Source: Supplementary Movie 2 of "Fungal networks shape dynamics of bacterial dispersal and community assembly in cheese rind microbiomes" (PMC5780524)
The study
The authors work with microbes isolated from cheese rinds. They grow the bacterium Serratia proteamaculans (strain BW106) with filamentous fungi, including Mucor lanceolatus (strain SN1), and study how the bacteria and the fungal networks interact, from single cells to whole communities.

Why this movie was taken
It is part of the microscopic description of encounters between the two species. Both were inoculated together in one spot on a thin layer (about 0.7 mm) of 1.5% BHI agar and kept at 24 °C for at least 10 h before imaging. Single panel, phase contrast, inverted microscope, 40× objective (0.6 NA), stated as 400× magnification. No fluorescent marker is used; grey levels are phase contrast only. Two Mucor hyphae enter from the left side; one Serratia colony lies slightly left of centre, next to the lower hypha. A red arrow, where it appears, is an annotation added by the authors. No clock or scale bar is visible in the first and last frames, and the frame interval is not stated. Mucor hyphae are given as 10–25 µm wide.

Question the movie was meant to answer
How do the bacteria of a colony behave when a fungal hypha is close by?

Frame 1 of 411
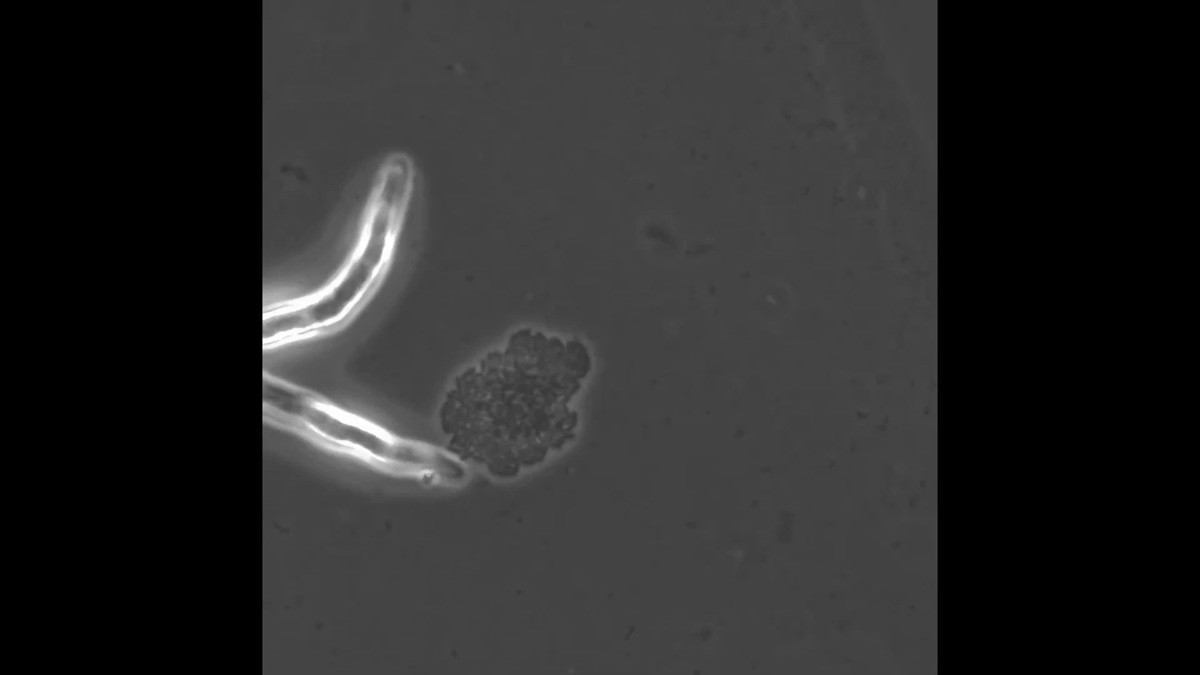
Two organisms with different ways of spreading meet here on agar. Mucor grows by polarised tip extension: in Mucor generally, vesicles deliver membrane and wall material to the apex while turgor and cytoplasmic flow push a mostly septum-free tube forward, even across dry surfaces. Serratia is a rod that divides in place and, in related strains, swims with flagella. Swimming needs liquid, and on firm 1.5% agar the water film is usually too thin, so cells stay packed in the colony where they were born. A hypha could change that, because its wettable wall can hold a film of water along its flanks; it also might leak nutrients or signals. The experiment asks whether the bacteria stay put, are pushed aside, or begin to move when a hypha comes close.

At this moment the Serratia cells form one compact, lobed microcolony about four hyphal widths across, with rods tightly packed and a sharp edge, as expected of growth by division without dispersal. The lower hypha's tapered apex already lies against the colony's near corner, while the upper hypha curves away, free of it. A faint rod-sized body lies near the upper hypha's tip, on the flank away from the colony, possibly a bacterium already on the fungus. A pale collar follows both hyphae, probably the liquid they hold. A single frame cannot show whether any cell is motile.

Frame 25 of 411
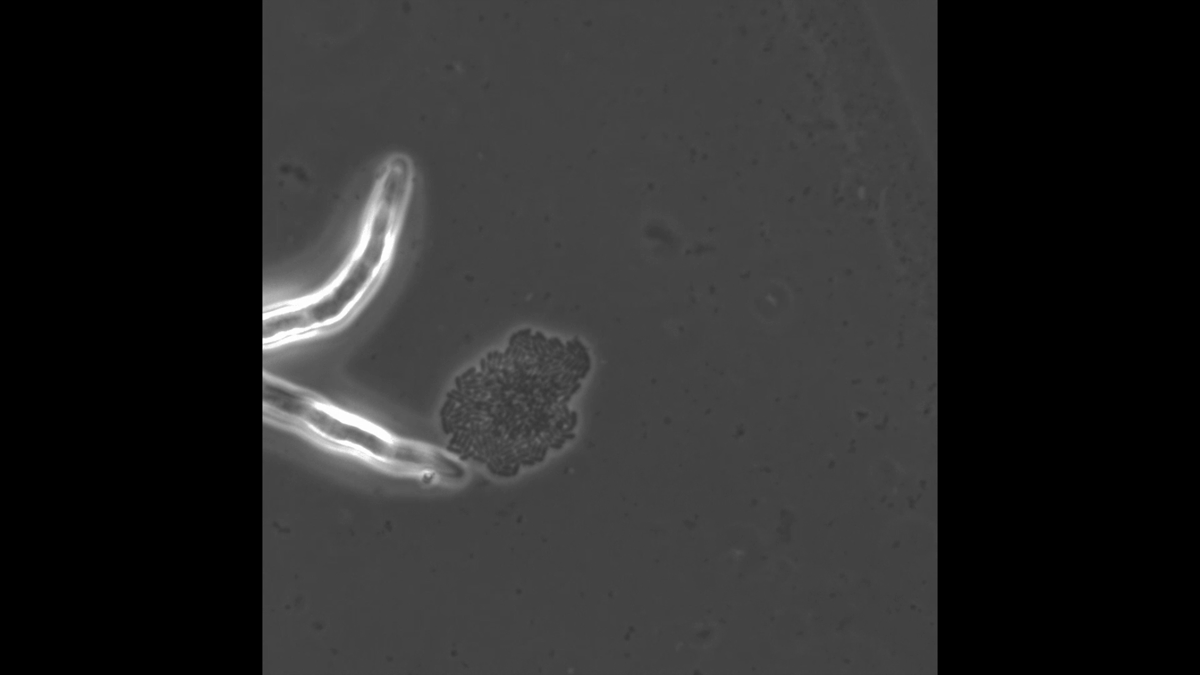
One bacterium is already moving on the fungus while the colony sits still. Beside the upper hypha's tip, on the flank away from the colony, a rod half hidden in the halo shifts by a little more than half a cell length toward the apex, turns slightly and then settles. It is separate from the packed colony, so it must have come from elsewhere or left earlier. Flagellar swimming or drift in the hyphal liquid could both move it this far.

In the colony no rod jostles or leaves: the cells keep their places in small aligned patches, as expected when daughters stay together after division. Probably a thin water film pins them; on rough wet surfaces, capillary pinning can overwhelm flagellar thrust (PMC4725831). They could also lack active flagella. The pale collar with a sharp outer edge, which also webs the angle between the hyphae, is probably the liquid layer. Along the lower hypha it runs up to the colony's near corner, so liquid may already touch the cells there. Neither Mucor tip advances, so this interval is short or both tips are paused.

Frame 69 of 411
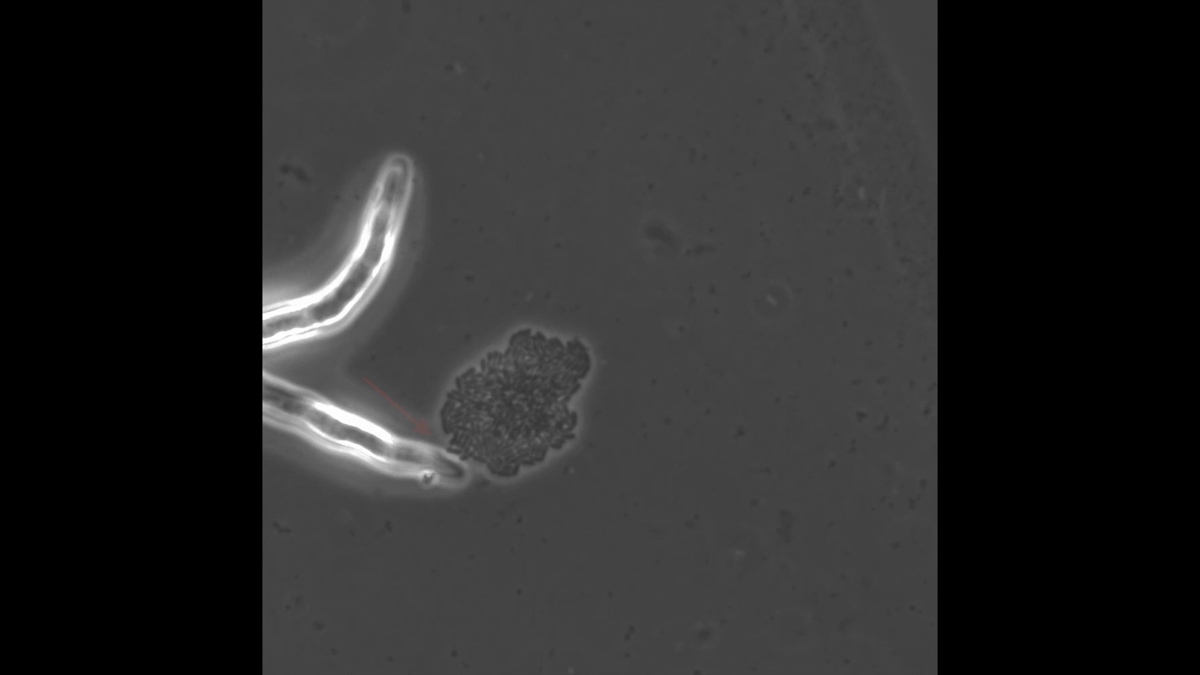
The rod on the upper hypha is on the move again, and the colony's outermost corner rod may be starting to give way. The upper cell rests beside the tip for about half of the interval, then turns and slides back by one to two cell lengths toward the older part of the hypha, still close to the wall. A pause followed by a reversed course fits a swimmer in a confined film better than steady one-way flow.

In the colony, the rod lying along the lower hypha's flank turns slowly by about five to eight degrees, so it is a little less parallel to the wall, while the packets behind it do not move. This is small but builds up gradually, as expected if the rod is only loosely held. Neither Mucor apex advances, which argues against a fungal push. The authors' arrow now points to this corner, where the pale collar along the hypha meets the colony. The collar's edge does not change, so no fresh spread of liquid is visible.

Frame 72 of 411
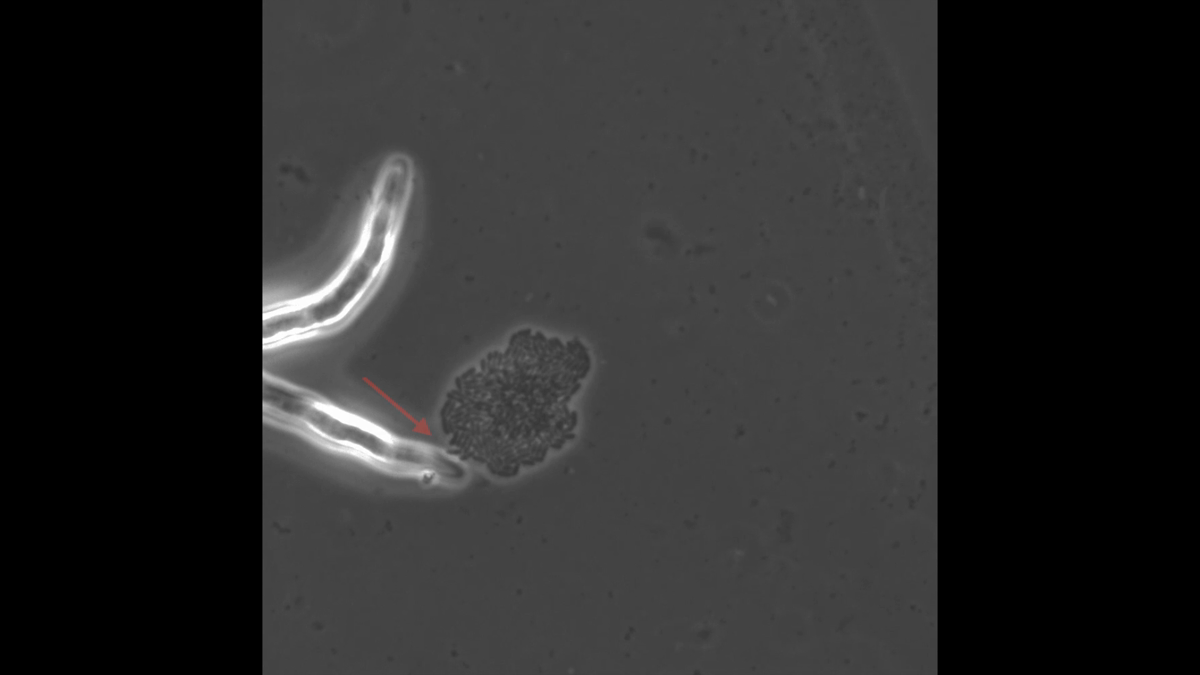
The Serratia rod at the colony corner is now clearly turning. Within three frames its bearing changes by several degrees, so it lies less parallel to the lower hypha's flank, and a pale gap opens between it and the packet behind. The neighbouring rods keep their bearings, so this is movement of one cell and not a change of focus. It has begun to separate from its packet, although it still lies in its notch.

Many packed rods are as close to the fungal tip but stay still. That suggests release depends on one cell's own contact with the liquid along the hypha, or on that cell alone having active flagella. A response this local and this fast fits a rod that already had the means to move, or a capillary pull, better than cells first building flagella, although the true frame interval is unknown. The rod on the upper hypha shifts only slightly. Both Mucor apices are unchanged, so the fungus is not levering the cell out.

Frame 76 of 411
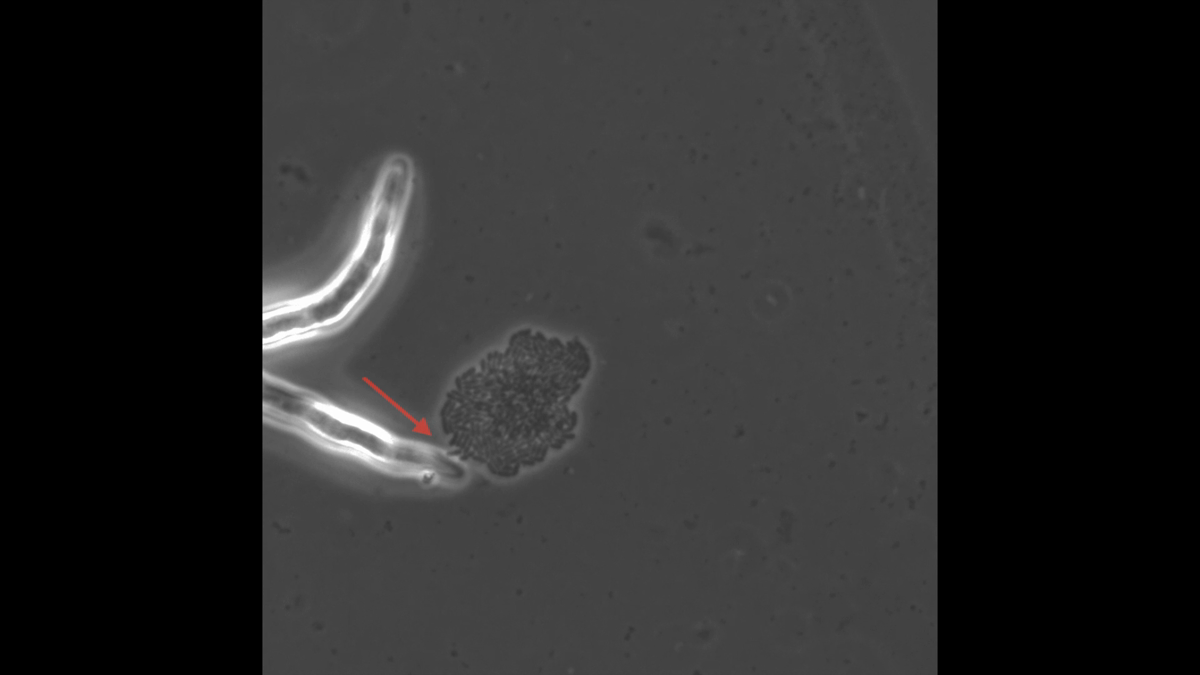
The corner rod is pivoting out of the Serratia colony. Over these four frames it turns by roughly twenty degrees: its bearing passes from nearly along the hyphal wall to slanting across it. The rod hinges at the end still touching the colony, and its free end swings toward the lower hypha's flank. The packets just behind it keep their places, so a focus shift cannot explain the turn.

A hinged swing of this kind is expected of a cell still held by its neighbours at one pole while the other pole enters the liquid along the hypha. Flagellar thrust could drive it, and so could capillary pull at the edge of that liquid. The Mucor apex does not advance, which argues against a push. The rest of the colony does not rearrange. On the upper hypha, the solitary rod keeps edging back from the tip along the wall, so bacteria are now moving at both hyphae.

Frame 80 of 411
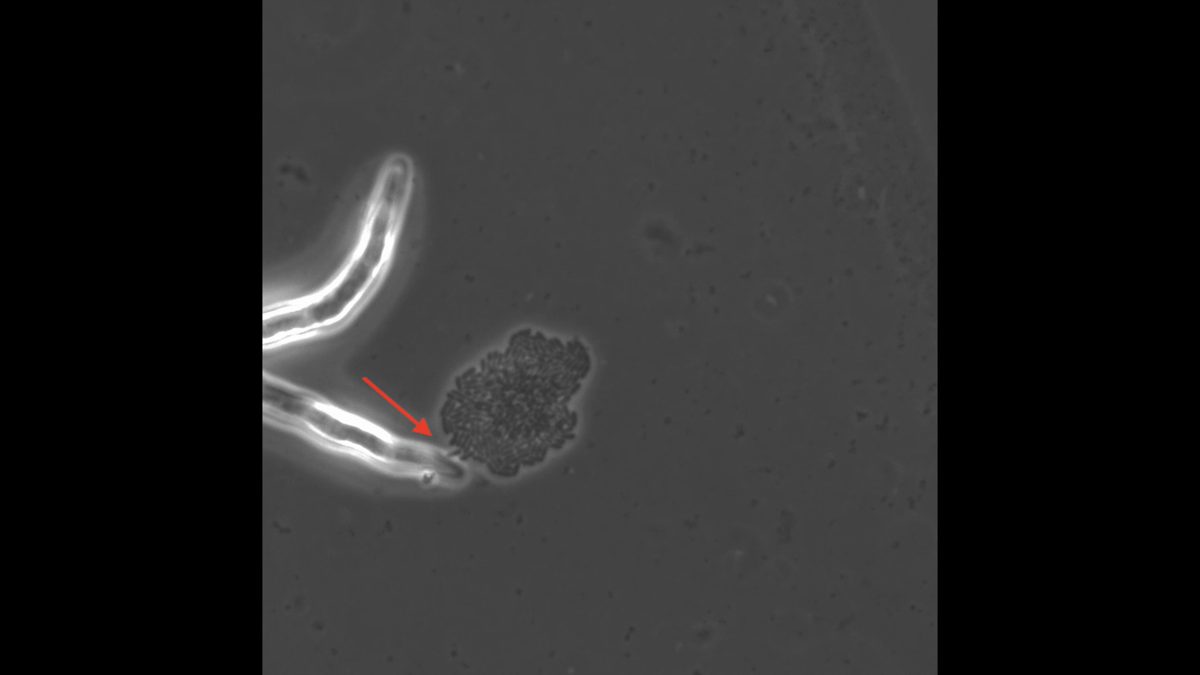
The corner rod keeps swinging away from the Serratia colony. It turns by another ten to fifteen degrees, so since the arrow appeared it has swung through about forty degrees and now lies obliquely, with its free end against the hyphal flank. Its other end stays at the colony and the packets right behind it keep their bearings, so the cell is loosened but not yet free.

The turn is steady and in one direction, which fits a rod being drawn or driven round a fixed pole. Flagellar thrust, or capillary pull from the liquid along the wall, could each supply the torque, and this movement cannot separate them. A push by the fungus is unlikely, because the Mucor apex does not advance. The rod on the upper hypha has meanwhile slid back by up to a cell length from the tip, close against the wall, so motion at the hyphae is not limited to the contact point.

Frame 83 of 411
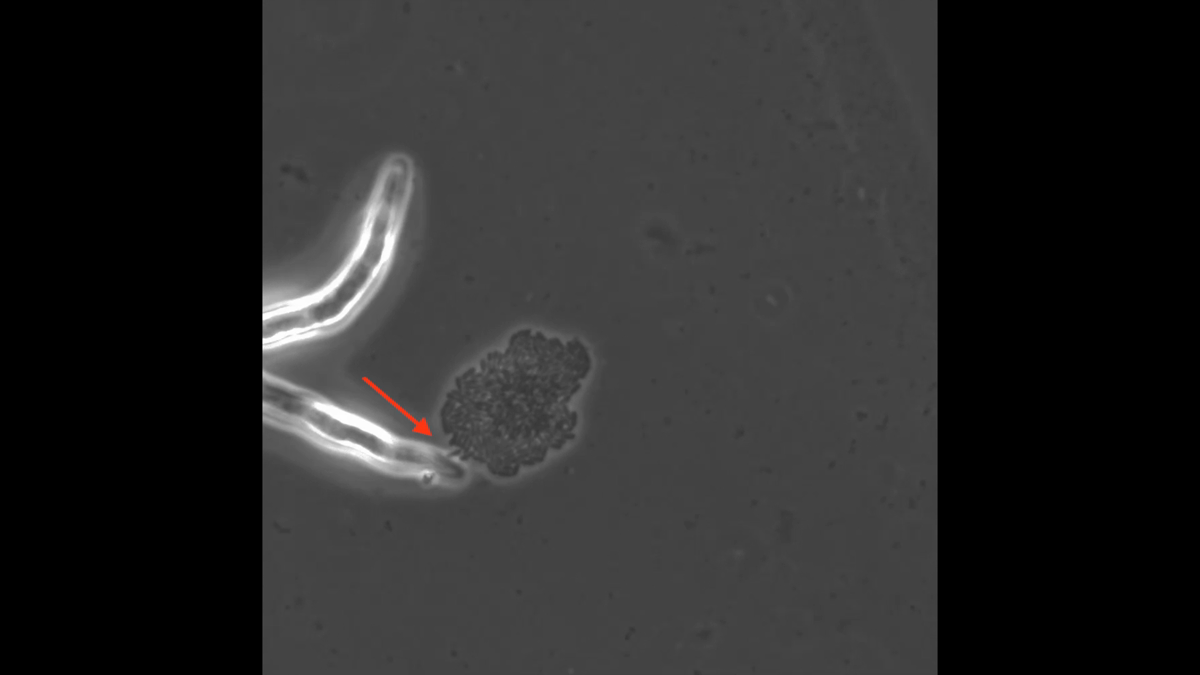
The corner rod pauses after its swing. It keeps the oblique bearing it reached, with one end still at the Serratia colony and the other against the flank of the lower hypha, so it bridges the gap. A cell swimming freely in liquid would normally turn again or leave quickly, so this one is probably still held at its colony end by surface tension or by contact with its neighbours. The swing that brought it here was a progressive turn and not a single slip, but it does not by itself prove flagellar thrust.

The rest of the colony is unmoved: outline and packets hold, and the softer look of the inner rods comes with a general change in image sharpness. Neither Mucor apex advances, and the pale collar where the hypha meets the colony keeps its edge. Contact with the hyphal liquid has therefore loosened one rod without wetting its neighbours enough to free them.

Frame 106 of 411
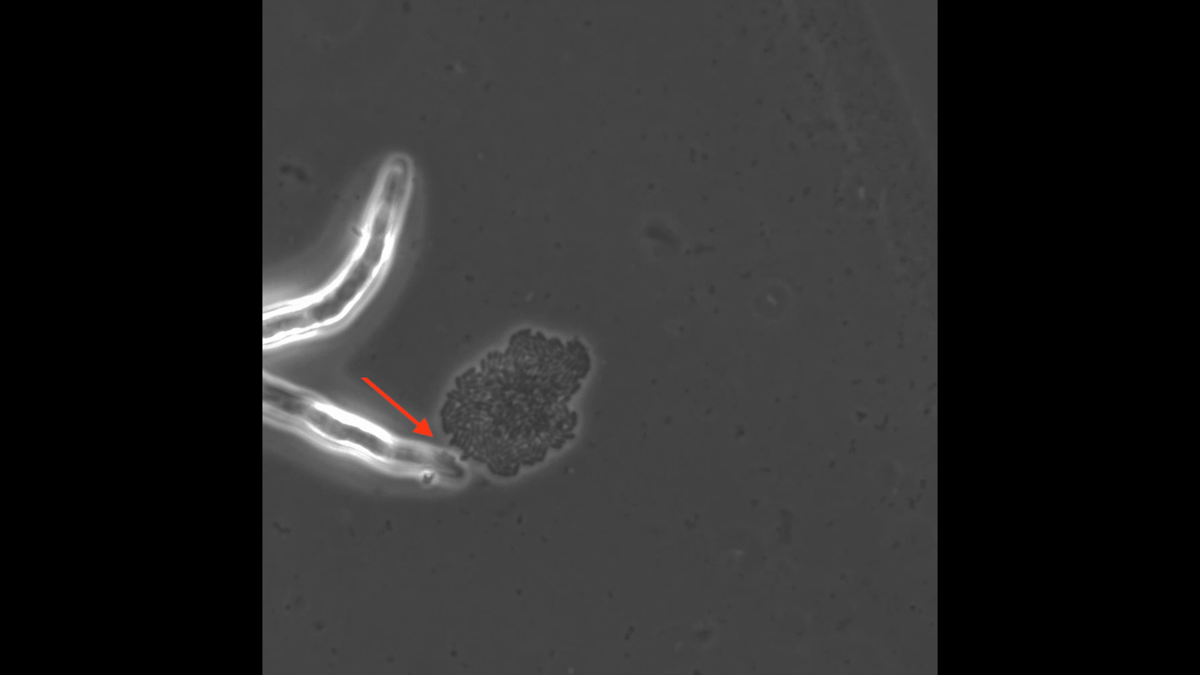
One Serratia cell leaves the colony. The bridging corner rod first steepens by another ten degrees or so; then, from frame 98 to frame 99, it swings round and comes to lie almost along the wall over the flank of the fungal tip. Its notch is empty from then on. Having turned slowly for about thirty frames, it breaks free in one, as expected when a cell held at one pole suddenly loses its hold. Capillary pull could have drawn it in, so this step alone does not prove swimming. Its packet neighbours stay put, and the Mucor tip does not advance to push it.

The rod on the upper hypha becomes easier to see as it turns outward from the wall partway through. It is the same cell that was beside that tip earlier, and it moves about one more cell length toward the older part of the hypha. Two single bacteria are now on the fungus, and only the lower one came from this colony within view.

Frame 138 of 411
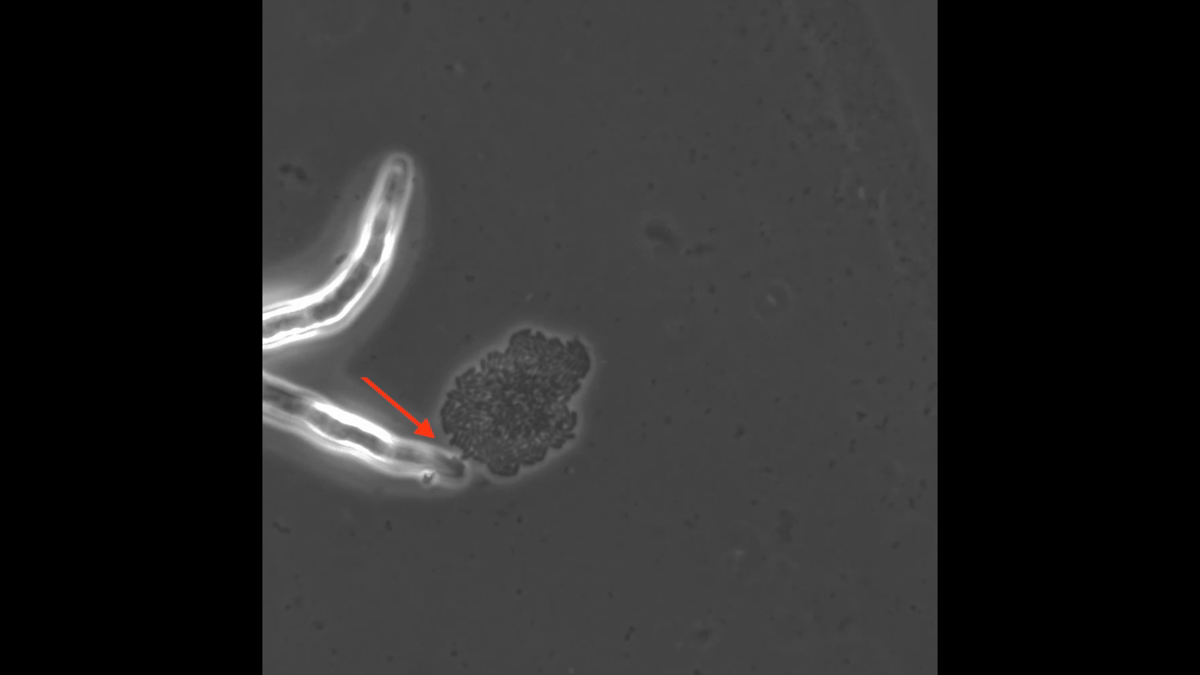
The two Serratia cells on the hyphae are probably swimming, while the colony stays packed. The one that left the colony remains a single rod over the lower tip. It first slides back from the apex by about half a cell length, then reverses and moves a little more than one cell length toward the apex, so it now lies across the very end of the tip. That reversal is hard to explain by steady flow along the wall.

The rod on the upper hypha works its way by about two more cell lengths toward the older part of that hypha. It swings repeatedly between lying along the wall and pointing outward to the edge of the pale collar, as a flagellated cell might when it meets the margin of a thin film and turns. Passive jitter could contribute to the swings, but less easily to the net progress. The colony corner stays empty where the first cell left and no second rod crosses. Neither Mucor tip advances.

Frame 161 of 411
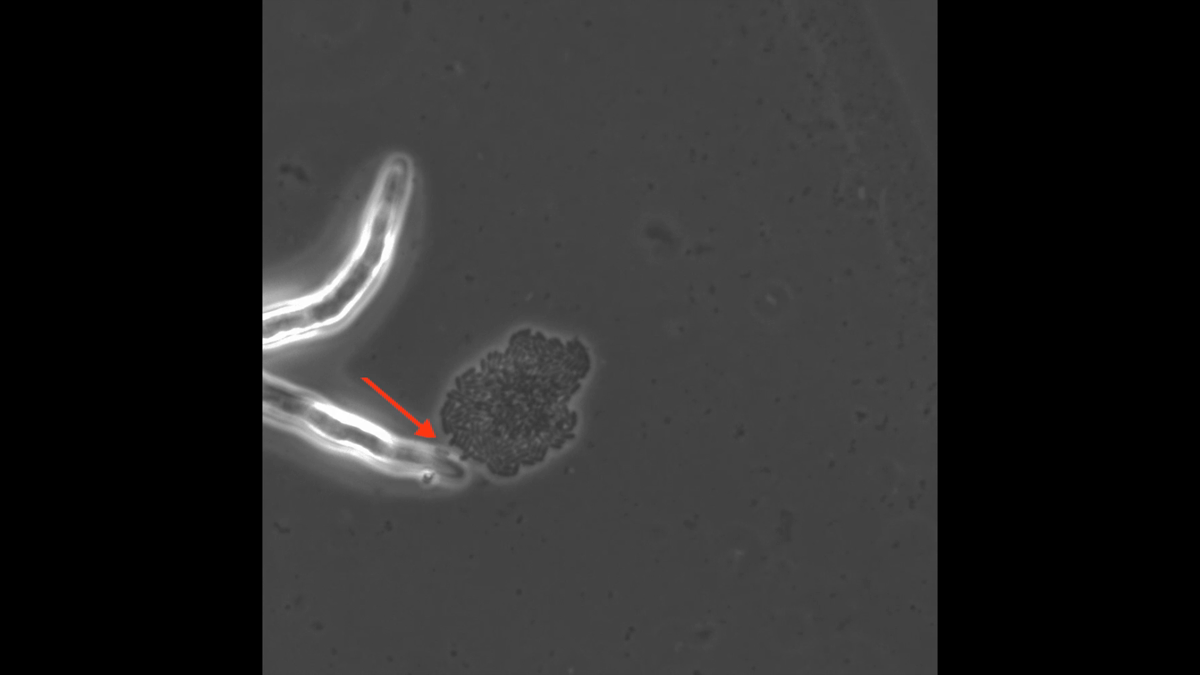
The Serratia cell released from the colony turns round and sets off back along the lower hypha. It starts over the very end of the tip, swings so that it points outward across the flank, then lines up with the wall again, and by the end it is more than one cell length farther from the apex. It is the same single rod throughout and no second cell has joined it. A change of direction after a turn fits flagellar swimming in a confined film better than one capillary pull.

The rod on the upper hypha does not leave. It stops pointing outward, lies close along the wall where halo nearly hides it, hardly moves for a while and then advances by one to two cell lengths toward the older part of the hypha. Both cells thus alternate between turning, pausing and travelling, while the rest of the colony remains packed. Neither Mucor tip advances, so the cells' progress is not carried by fungal growth.

